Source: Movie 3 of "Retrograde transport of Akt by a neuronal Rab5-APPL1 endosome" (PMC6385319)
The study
The authors use fast live imaging and automated tracking to measure how early endosomes carrying the small GTPase Rab5, or proteins that bind it, behave in axons of cultured mouse hippocampal neurons.

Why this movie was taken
It is the live recording of APPL1, a Rab5-binding adaptor protein. Primary neurons were grown in a microfluidic chamber whose narrow channels separate axons from cell bodies, with BDNF on the far side. They expressed mCherry-APPL1 from a lentivirus and were imaged at about day 15 in culture on a spinning disc microscope at 2-4 frames per second. One panel, one channel; the greyscale appears inverted, so dark means more mCherry-APPL1 signal. In the matching figure the cell bodies lie to the left; the same orientation is likely here but not stated for the movie. The printed clock runs from 0 to about 56 s over 130 frames (about 0.43 s apart). Scale bar 10 µm.

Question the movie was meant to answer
Do APPL1-labelled structures in axons move, and if so in which direction, how far and how fast?

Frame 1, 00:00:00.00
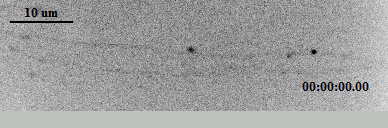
These are hippocampal axons threaded through a microchannel, with their cell bodies probably to the left and BDNF supplied at the far end. In other cells, APPL1 binds active Rab5 through its BAR and PH domains, attaches dynamically to endosomal membrane and links receptors such as the NGF receptor TrkA to signalling (PMC2930004); a comparable role with TrkB here is an inference. Axonal microtubules generally point plus-end outward, so dynein would carry an endosome toward the soma and kinesins toward the tip; an endosome with neither motor engaged, or one that is tethered, would stay put or jitter. The recording asks which of these APPL1 carriers do, and how far and fast they go.

At the start, mCherry-APPL1 is strongest in two puncta about 19 µm apart, with a weaker one roughly 4 µm from the right-hand punctum on its presumed soma side. Several much fainter puncta lie near the presumed soma end and in neighbouring axons. Each is probably an endosome or a tight cluster, since optical blur hides true size. Faint, thin stretches of signal trace at least two axons, consistent with dilute cytosolic or weakly membrane-bound APPL1, so very dim carriers could be lost in the noise. A single frame cannot tell moving endosomes from parked ones.

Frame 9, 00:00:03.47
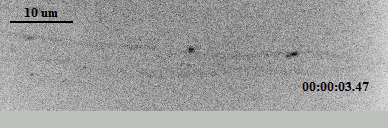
The outer APPL1 endosome switches from parked to fast directed transport toward the presumed soma. It holds still until about 2.2 s, then covers roughly 3 µm along the axon by 3.5 s. That averages about 2.4 µm/s, with the last step probably above 3 µm/s. At 3.0 s its signal is smeared lengthwise, as expected if it travelled during the exposure, so the dimming there need not mean APPL1 loss.

Such a run is far too fast and straight for diffusion. If the orientation holds, dynein probably drives it; engagement of the motor or release from a tether could explain the abrupt start.

The runner has now reached the weaker APPL1 structure, which stayed put, and their signals nearly merge. This could be passing, docking or fusion; one frame cannot separate them. The central endosome has not moved, so a parked and a mobile carrier coexist in neighbouring stretches of axon.

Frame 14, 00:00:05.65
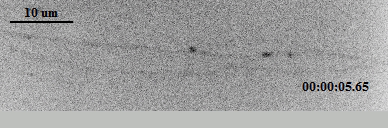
The mobile APPL1 endosome pauses beside the weaker structure, then breaks away and resumes its run toward the presumed soma. From 3.5 to 4.8 s it creeps less than 1 µm while the two signals merge into one compact spot. By 5.65 s it is about 3.5 µm beyond, an average near 4 µm/s over the last 0.9 s. Its elongated signal at 5.2 s again fits movement during the exposure.

A weaker punctum remains where the stationary structure sat, which argues against lasting fusion and favours passing or brief docking. Brief fusion followed by fission, or exchange of contents, would look the same here.

Movement is therefore stop-and-go. The pause could reflect crowding or a transient tether at the parked structure, or motors disengaging; restarting in the same direction fits dynein re-engaging, if the orientation holds. The central endosome still has not moved, so this motion belongs to the individual carrier rather than to drift of the axon.

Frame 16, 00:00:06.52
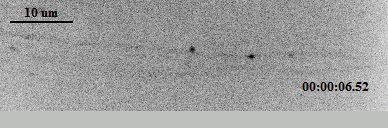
The mobile APPL1 endosome keeps running toward the presumed soma but slows as it goes. It covers about 1.5 µm in the first 0.43 s and about 0.9 µm in the next, so its speed falls from roughly 3.5 to 2 µm/s. This is probably still dynein-driven; fewer engaged motors, local obstacles or the start of another pause could each explain the slowing.

As it slows, its stretched signal tightens into a compact, strong spot. The total signal is nearly the same in both states, which supports the earlier reading that the dimming during fast travel was motion blur: APPL1 stays on the carrier while it moves.

The weaker structure stays close to its place, now about 6 µm behind, which further argues against lasting fusion. The central endosome is also still parked, about 9 µm ahead on what may be the same axon. Faint APPL1 puncta near the presumed soma end have kept their places since the start, so they are parked structures rather than new arrivals.

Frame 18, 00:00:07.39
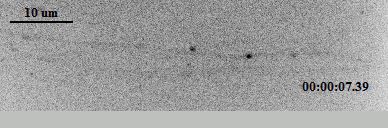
The mobile APPL1 endosome comes to a halt, its second pause within about 6 µm of travel. It advances only about 0.5 µm toward the presumed soma in the first 0.43 s, roughly 1.3 µm/s, then makes no further progress; a backward shift of 0.1-0.2 µm is too small to call a reversal. Its signal rounds up as it stops, so APPL1 remains on the parked carrier. The slowing in the last note was therefore the lead-in to a pause.

No other APPL1 punctum is visible at this site, so stopping does not seem to need an APPL1-positive partner. Motor detachment, a kinesin opposing dynein, a microtubule end or an unlabelled obstacle could each be responsible.

The weaker structure may be creeping outward, by about 0.5 µm over the interval, but it is too dim to be sure. The central endosome stays parked about 9 µm ahead; its slight dimming in one frame could be focus.

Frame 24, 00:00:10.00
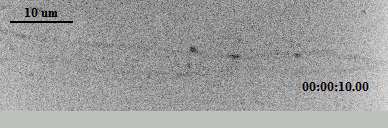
The mobile APPL1 endosome ends its second pause and sprints again toward the presumed soma. Until 9.56 s it only inches that way, about 0.5 µm in 2.2 s (roughly 0.2 µm/s). It then covers about 1.7 µm in one 0.43 s step, near 4 µm/s, and its signal stretches and dims as in earlier runs.

The pause is therefore slow creep rather than a full stop. Steady inching in the run direction suggests the endosome stays attached to its track, probably with dynein working against a drag, a tether or an opposing kinesin; abrupt release of that resistance would explain the restart. Slow movement of whatever it is attached to could also produce the creep.

The weaker structure moves a further 0.5 µm or so outward, which strengthens the earlier hint of creep. The central endosome shifts barely 0.1 µm, so drift of the whole field cannot account for these opposing movements. The runner is now about 6.5 µm from it.

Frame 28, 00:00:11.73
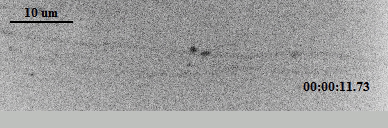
The mobile APPL1 endosome keeps running toward the presumed soma and closes on the parked central endosome. It covers about 4.7 µm in 1.73 s, an average of 2.7 µm/s, without a full pause: speed dips from about 3.3 to 1.4 µm/s around 10.9 s, then returns to about 3 µm/s. Such a dip probably reflects dynein working against a brief obstacle or opposing load without letting go; changing motor number would look similar. Its signal stretches and pales again once it speeds up.

The carrier's path bends toward the central endosome, and the two are now about 2 µm apart, which supports a shared axon. The central endosome has not been mobilised by its neighbour's approach.

A second APPL1 structure is now on the move. A faint one near the presumed soma end, parked until about 9 s, runs roughly 2.5-3 µm somaward in this interval, near 1.6 µm/s, so directed transport is not confined to the strong carrier.

The weaker structure ends its outward creep about 1.2 µm from where it started and turns back by about 0.5 µm. The smooth course suggests a real local displacement, perhaps on an elastic tether or a shifting track. A faint punctum about 2.5 µm beside the central endosome, probably in a neighbouring axon, stays put.

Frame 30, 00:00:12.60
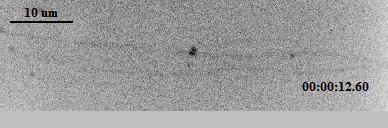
The mobile APPL1 endosome runs right up alongside the parked central endosome without pausing first. It advances about 1.1 µm toward the presumed soma in each 0.43 s step, a steady 2.5 µm/s or so, as expected if dynein stays engaged. Midway its signal is compact rather than stretched, so it probably slowed briefly during that exposure.

By 12.60 s the two signals form one double-lobed body. The carrier's likely lobe sits slightly somaward of the central endosome and about 0.6 µm to its side. This fits two carriers passing on separate microtubule tracks, though docking or early fusion would look similar; whether the lobes separate will tell. The sideways gap does not close, so the earlier case for a shared axon is weaker: a thick axon or two adjoining ones would both fit.

The central endosome has not been visibly displaced. The weaker structure keeps drifting back somaward, by a further 0.3 µm. The faint second runner reaches the soma-end edge of the field by 12.60 s, some 4 µm from where it had been parked.

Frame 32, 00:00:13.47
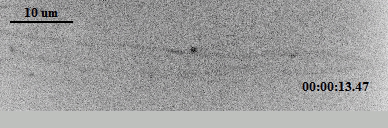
The mobile APPL1 endosome passes the parked central endosome and speeds up on the far side, still heading toward the presumed soma. The double-lobed body splits into two signals: the carrier is about 1.2 µm beyond its neighbour at 13.04 s and about 2.9 µm beyond at 13.47 s. Its speed rises from roughly 2-2.5 to about 4 µm/s, so the encounter brings no visible pause, unlike the first one. The separation argues against lasting docking or fusion and favours passing on separate tracks, though a very brief contact cannot be excluded.

The carrier's signal now stretches to nearly 3 µm and curves along the faint axon trace. Motion during the exposure probably explains most of this, although a membrane tubule pulled out by dynein would look similar.

The central endosome stays strong and does not follow, so it probably lacks engaged motors or is tethered; being passed closely is not enough to mobilise it. At the presumed soma end, the faint second runner has left the field. The weaker outer structure shows no clear further shift.

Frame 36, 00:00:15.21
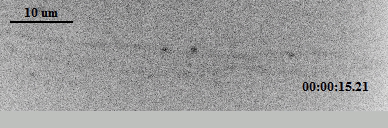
The mobile APPL1 endosome stops for a third time, about 4.5 µm past the central endosome. It advances roughly 1.5 µm toward the presumed soma in the first 0.43 s, then stays within a stretch of about 0.5 µm for 1.3 s, shifting slightly forward, back and forward. Those shifts are near the localisation error; if real, they fit a tethered carrier jiggling or dynein opposed by a kinesin, rather than the one-way creep of the second pause.

As the carrier stops, its stretched signal becomes a compact spot at the leading end, which favours motion blur over a lasting tubule. The stationary spot, however, carries only about half the total signal it had in its earlier pauses. Blur cannot explain that now; a shift in depth out of focus or loss of some APPL1 would both fit. No APPL1-positive neighbour is visible at the site, again suggesting that pausing does not require one.

From its first departure the carrier has covered about 23 µm in some 12 s, near 2 µm/s with pauses included. The central endosome remains parked, and the weaker outer structure shows only a small somaward shift.

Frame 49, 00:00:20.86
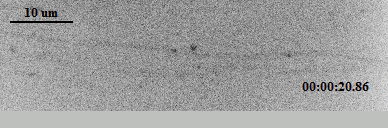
The mobile APPL1 endosome reverses, backing away from the presumed soma for the first time. After edging about 0.3 µm somaward by 16.08 s, it moves some 1.6 µm outward by 19.13 s, then nearly stops about 3 µm short of the central endosome. That averages about 0.5 µm/s, several times slower than its earlier runs and uneven: about 0.9 µm/s at first, then slower.

Opposite-directed motion during a pause fits a kinesin on the same carrier gaining over dynein, if the orientation holds; vesicles carrying only purified dynein and kinesin-3 reverse in this way without added regulators (PMC10662051). Elastic recoil of a tether, or movement of the attached track, could look similar. Its signal stays compact, as expected at this speed, with APPL1 still on board.

The central endosome stays parked, which rules out whole-field drift, and the weaker outer structure shifts only about 0.4 µm somaward. The faint punctum beside the central endosome hops about 1.5 µm outward between 18.3 and 19.6 s and settles there, probably a short outward run in a neighbouring axon.

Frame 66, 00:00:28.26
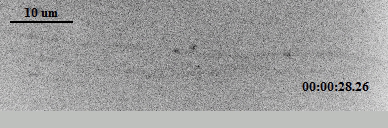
The mobile APPL1 endosome settles into its longest pause so far. It holds position to within about 0.1-0.2 µm until 25.65 s, then shifts roughly 0.4 µm outward by 26.95 s and stays there, now about 2.7 µm from the central endosome. The reversal was therefore a short excursion rather than the start of a sustained outward run. Balanced dynein and kinesin, motor detachment or a tether would all fit; the late nudge suggests some residual kinesin pull or slight movement of its attachment, though it is close to the localisation error.

APPL1 remains on the endosome while it is parked, so long immobility does not require loss of the adaptor.

The central endosome and weaker outer structure stay put, as do faint puncta near the presumed soma end. The punctum beside the central endosome holds its new place, so its outward hop was a single short run. A dim spot about 7 µm somaward of it, probably in a neighbouring axon, also keeps one position. It fades in and out of the noise but is a parked structure, not an arrival.

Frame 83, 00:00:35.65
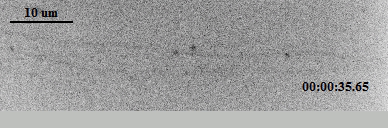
The formerly mobile APPL1 endosome stays parked, with no net travel for the full 7.4 s. It holds to within about 0.2-0.4 µm, close to the localisation error, still some 2.8 µm on the presumed soma side of the central endosome. The small outward nudge in the last note is not followed by more, so it gives little support for a kinesin still winning; a tether, motor detachment or balanced motors all remain possible. Its signal fluctuates without a trend, so APPL1 stays on board.

Transport continues nearby. The dim APPL1 structure parked in the neighbouring axon leaves its site at about 32 s, travels roughly 3 µm somaward in about 2 s and stops again by 33.9 s. It is faint in transit, as a moving carrier would be, then recovers at the new site. Its short run while the main carrier sits still suggests that starting and stopping are decided locally.

The central endosome has now been stationary for over 35 s and the weaker outer structure only jitters. A faint punctum at the extreme soma end keeps the place it has held since the start, and the punctum beside the central endosome also stays where it settled, close to the noise in single frames.

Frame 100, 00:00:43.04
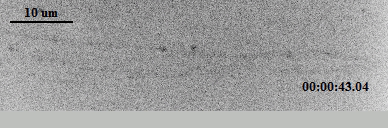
The long-parked APPL1 endosome leaves its longest pause and heads toward the presumed soma again, in a single hop. It stays in place until about 42.2 s, covers about 1.7 µm by 42.6 s, near 4 µm/s, and then halts there through 43.04 s. The pause of more than 20 s was therefore reversible and the carrier remained transport-competent with APPL1 aboard; dynein re-engaging, tether release or kinesin letting go would all fit. It is now about 4.8 µm past the central endosome, roughly back where it stopped before reversing.

Shortly before, from about 39.6 s, a faint APPL1 signal appears some 2 µm somaward of the parked endosome and draws closer until the two join at about 42 s, just as it leaves. A dim carrier meeting it, or a tubule reaching along the track, would fit; a causal link to the restart is only a guess.

A second, dim carrier enters the axon outward of the weaker structure, blurred into a short streak. It shifts somaward from about 7.5 to 6 µm away between 42.6 and 43.04 s, so it is probably fast too.

The central endosome remains parked, the weaker structure only jitters, and the faint punctum beside the central endosome still holds its place.

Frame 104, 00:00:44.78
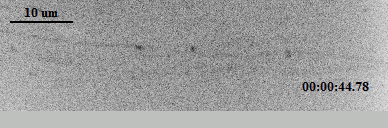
The mobile APPL1 endosome resumes its run after the longest pause, so the restart was true transport. It stays halted for the first 0.43 s, dimmer than before, and then covers about 3.7 µm toward the presumed soma by 44.78 s, near 3 µm/s. That matches its early runs, so more than 20 s parked did not impair it. If the orientation holds, dynein probably drives it again. By the end its signal is compact and stronger about 8.5 µm past the central endosome, so APPL1 remains aboard.

The dim second carrier keeps coming somaward: from about 6 µm outward of the weaker structure it closes to some 2-3 µm by 43.91 s, close to 4 µm/s. By 44.78 s it can no longer be told apart from the weaker structure and the noise around it. The weaker structure itself is no stronger than before, so lasting fusion gains no support, and the carrier may simply be passing.

The central endosome remains parked.

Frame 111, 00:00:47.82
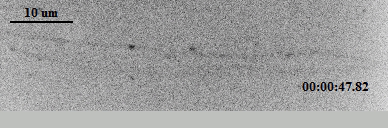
The mobile APPL1 endosome brakes from its fast run into slow creep, still toward the presumed soma. It advances about 0.5 µm in the first 0.43 s, near 1.2 µm/s, then only about 0.7 µm over the next 2.6 s, or roughly 0.3 µm/s, ending some 9.7 µm past the central endosome. The small steps all run the same way, so this resembles the second pause rather than the long, nearly motionless one. Dynein probably stays engaged against a drag, tether or opposing kinesin, although slow movement of an attached structure would look similar. Its signal is compact and stronger than during the long pause, so APPL1 remains aboard.

The dim second carrier reappears on the somaward side of the weaker structure by about 45.7 s and keeps going, at roughly 3 µm/s, to about 5 µm outward of the central endosome at 47.82 s. Its course lines up with the approach seen at 42.6-43.9 s, so it most likely passed the weaker structure without pausing. The weaker structure stays behind, jittering by about 0.2 µm.

The central endosome stays parked. The dim punctum about 5 µm to the side of the creeping carrier, in the neighbouring axon, keeps the place it took after its short run.

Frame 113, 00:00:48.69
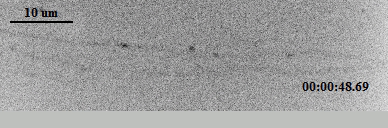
The mobile APPL1 endosome speeds up from creep to sustained movement toward the presumed soma. It advances about 0.6 µm in each of two 0.43 s steps, near 1.4 µm/s, several times its creep rate but about half its fastest runs, and is now about 10.7 µm past the central endosome. Dynein that stayed engaged and shed part of a drag or opposing kinesin load would fit. Its signal stays strong, so APPL1 remains aboard.

The dim second APPL1 carrier follows along the axon, closing on the central endosome from about 4.9 to 3.8 µm on its outer side, near 1.3 µm/s. It has slowed from roughly 3 µm/s and its signal is more compact, as expected if less of it is blurred. Its track runs back through the weaker structure's position to the streak seen around 43 s, so it is very probably the same carrier throughout. Two carriers are thus travelling somaward one behind the other, each at its own changing speed.

The central endosome and weaker structure stay parked.

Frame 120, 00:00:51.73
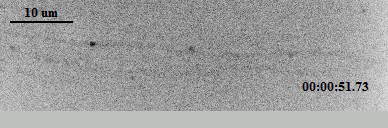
The mobile APPL1 endosome sustains its run toward the presumed soma and slows only at the end. It travels about 5 µm in 3 s, holding roughly 1.6-1.9 µm/s, briefly reaching about 2.3 µm/s, then dropping to about 0.8 µm/s in the last step. If the orientation holds, this fits dynein staying engaged without the earlier drag; the slowing could be motor release, an obstacle or the start of another pause. Its signal ends compact and strong, so APPL1 remains aboard, about 16 µm past the central endosome.

The dim second punctum keeps closing on the central endosome, from about 3.9 to 2 µm in the first 0.87 s, which strengthens the case for another somaward carrier. The central signal then looks broader from 50.43 to 51.30 s and smaller and dimmer again by 51.73 s. Arrival and brief overlap would fit, but no carrier clearly emerges on the far side, so passing, docking and loss into noise remain open.

The central endosome and weaker outer structure stay parked.

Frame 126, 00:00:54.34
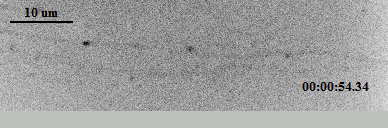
The mobile APPL1 endosome brakes into a brief pause, then edges toward the presumed soma again. It advances about 0.6 µm in the first 0.87 s, stays within about 0.2 µm for the next 1.3 s, then gains roughly 0.4 µm in the last step, near 0.9 µm/s. The slowing in the last note was therefore the lead-in to a pause. Dynein opposed by a drag, tether or kinesin would fit; the small backward shift during the pause is too close to the localisation error to call a reversal. Its signal remains strong and stretches slightly in the last frame, which fits renewed movement with APPL1 aboard.

A faint, stretched signal recurs from 53.04 s about 8.5 µm somaward of the central endosome, near where the first carrier crept earlier. It could be the dim second carrier after passing the central endosome, but that passage was not seen and the signal barely travels, so uneven axonal APPL1 or noise would also fit.

The central endosome stays parked, and the weaker structure only jitters.

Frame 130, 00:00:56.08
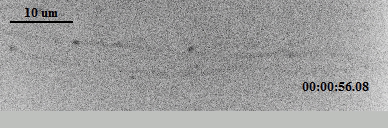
The mobile APPL1 endosome leaves its brief pause and travels steadily toward the presumed soma. It covers about 1.6 µm in 1.7 s, near 1 µm/s, slower than its fastest runs. Dynein working against residual drag would fit. Its signal weakens in the last frame, more than this modest speed would readily explain by blur; slight defocus is likely, but APPL1 loss cannot be excluded.

The faint, stretched signal behind it now lies some 11 µm somaward of the central endosome, up from 8.5 µm. This shift makes it more plausible that the dim second carrier did pass the central endosome and is following, though the signal is lost in some frames between.

The central endosome never left its axonal site, and the weaker structure only jitters. The strongest carrier has moved about 38 µm net, mostly somaward, averaging roughly 0.7 µm/s from first departure because fast runs alternate with pauses and a short reversal. It was not alone: the dim second carrier, a faint structure that ran out at the presumed soma end and a short run in a neighbouring axon all went the same way, against one short outward hop.

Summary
APPL1 rides on endosomes that are either parked or carried along axonal microtubules, and one strong carrier switched repeatedly between these states. If the cell bodies lie to the left, it travelled mainly somaward, probably driven by dynein. It left its site at about 2.2 s, paused briefly beside a weaker APPL1 structure, and ran on with a second, creeping pause (about 7-9.5 s). It passed the parked central endosome at 12.6-13.5 s without stopping.

It stopped again by about 14 s, then backed outward about 1.6 µm between 16 and 19 s. It stayed nearly immobile until about 42.2 s, hopped 1.7 µm, halted for under a second, then resumed somaward travel, with slower stretches and a brief pause, until 56.08 s.

Fainter carriers moved too. One near the soma end left its site at about 9 s and ran out of the field by 13 s. A dim second carrier ran about 22 µm down the same axon between 42.6 and 50 s. A neighbouring-axon structure shifted 3 µm somaward at 32-34 s, and another hopped 1.5 µm outward at 18-20 s. The central endosome kept its site throughout. Starting and stopping were therefore controlled at the level of each carrier. Runs resemble engaged motors, whereas pauses could reflect tethers, obstacles, detachment or opposing kinesin; the movie does not show which.

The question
The movie shows that APPL1 structures in axons move. The main carrier covers about 38 µm net (compare 0, 10.00, 20.86, 44.78 and 56.08 s). Fast runs reach about 2.5-4 µm/s (3.5-6.5, 9.6-13.5 and 43.5-44.8 s), later runs are often 1-2 µm/s, and the average including pauses is about 0.7 µm/s. The dim second carrier averaged about 3 µm/s.

Direction was predominantly toward the presumed soma: all four longer movers went that way, and outward motion was limited to one slow reversal and one 1.5 µm hop. Retrograde runs broken by pauses, rarely reversing, are also known for BDNF-carrying endosomes in sensory axons (PMC9008462).

The central endosome and several faint puncta show that others remain parked. A handful of tracks in under a minute cannot establish typical run length or mobile fraction, dim carriers are easily missed, and orientation is inferred.

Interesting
1. The carrier restarted after more than 20 s of near-immobility (about 19-42 s). From 39.6 s a faint APPL1 signal drew up to it from the soma side and joined it just before it left. Pausing may be a reversible state, ended by motor re-engagement, a meeting with another carrier or a tubule reaching the track. The restart is certain; the link to the faint signal is a guess. APPL1 endosomes can be tethered to cortical actin by myosin VI in HeLa cells (PMC5469940), so co-imaging actin, dynein and microtubule ends, with acute inhibition, could test this.

2. The main carrier paused beside the weaker structure (3.5-4.8 s) but passed the central endosome without stopping (12.6-13.5 s). The dim second carrier seems to do the reverse: it apparently passed the weaker structure without pausing (about 44-45 s) and overlapped the central endosome for about a second (50.4-51.3 s). Encounters may thus be carrier-specific, with docking, content exchange or separate tracks all possible. Two-colour cargo labelling and super-resolution imaging of tracks could tell.

3. After the main carrier broke away, the weaker structure moved smoothly about 1.2 µm outward by 10-11 s and was back near its start by about 20 s. An elastic tether, a shifting microtubule or opposing motors could do this. The displacement is real, its cause unknown; co-imaging of microtubules, actin or ER, with disruption, could test it.

4. The carrier's total signal fell to about half after 13 s and returned to its starting level by 52 s. Bleaching cannot explain a recovery; a change in depth is likely, but reversible APPL1 exchange is possible. A second membrane label or a volume recording would separate them.

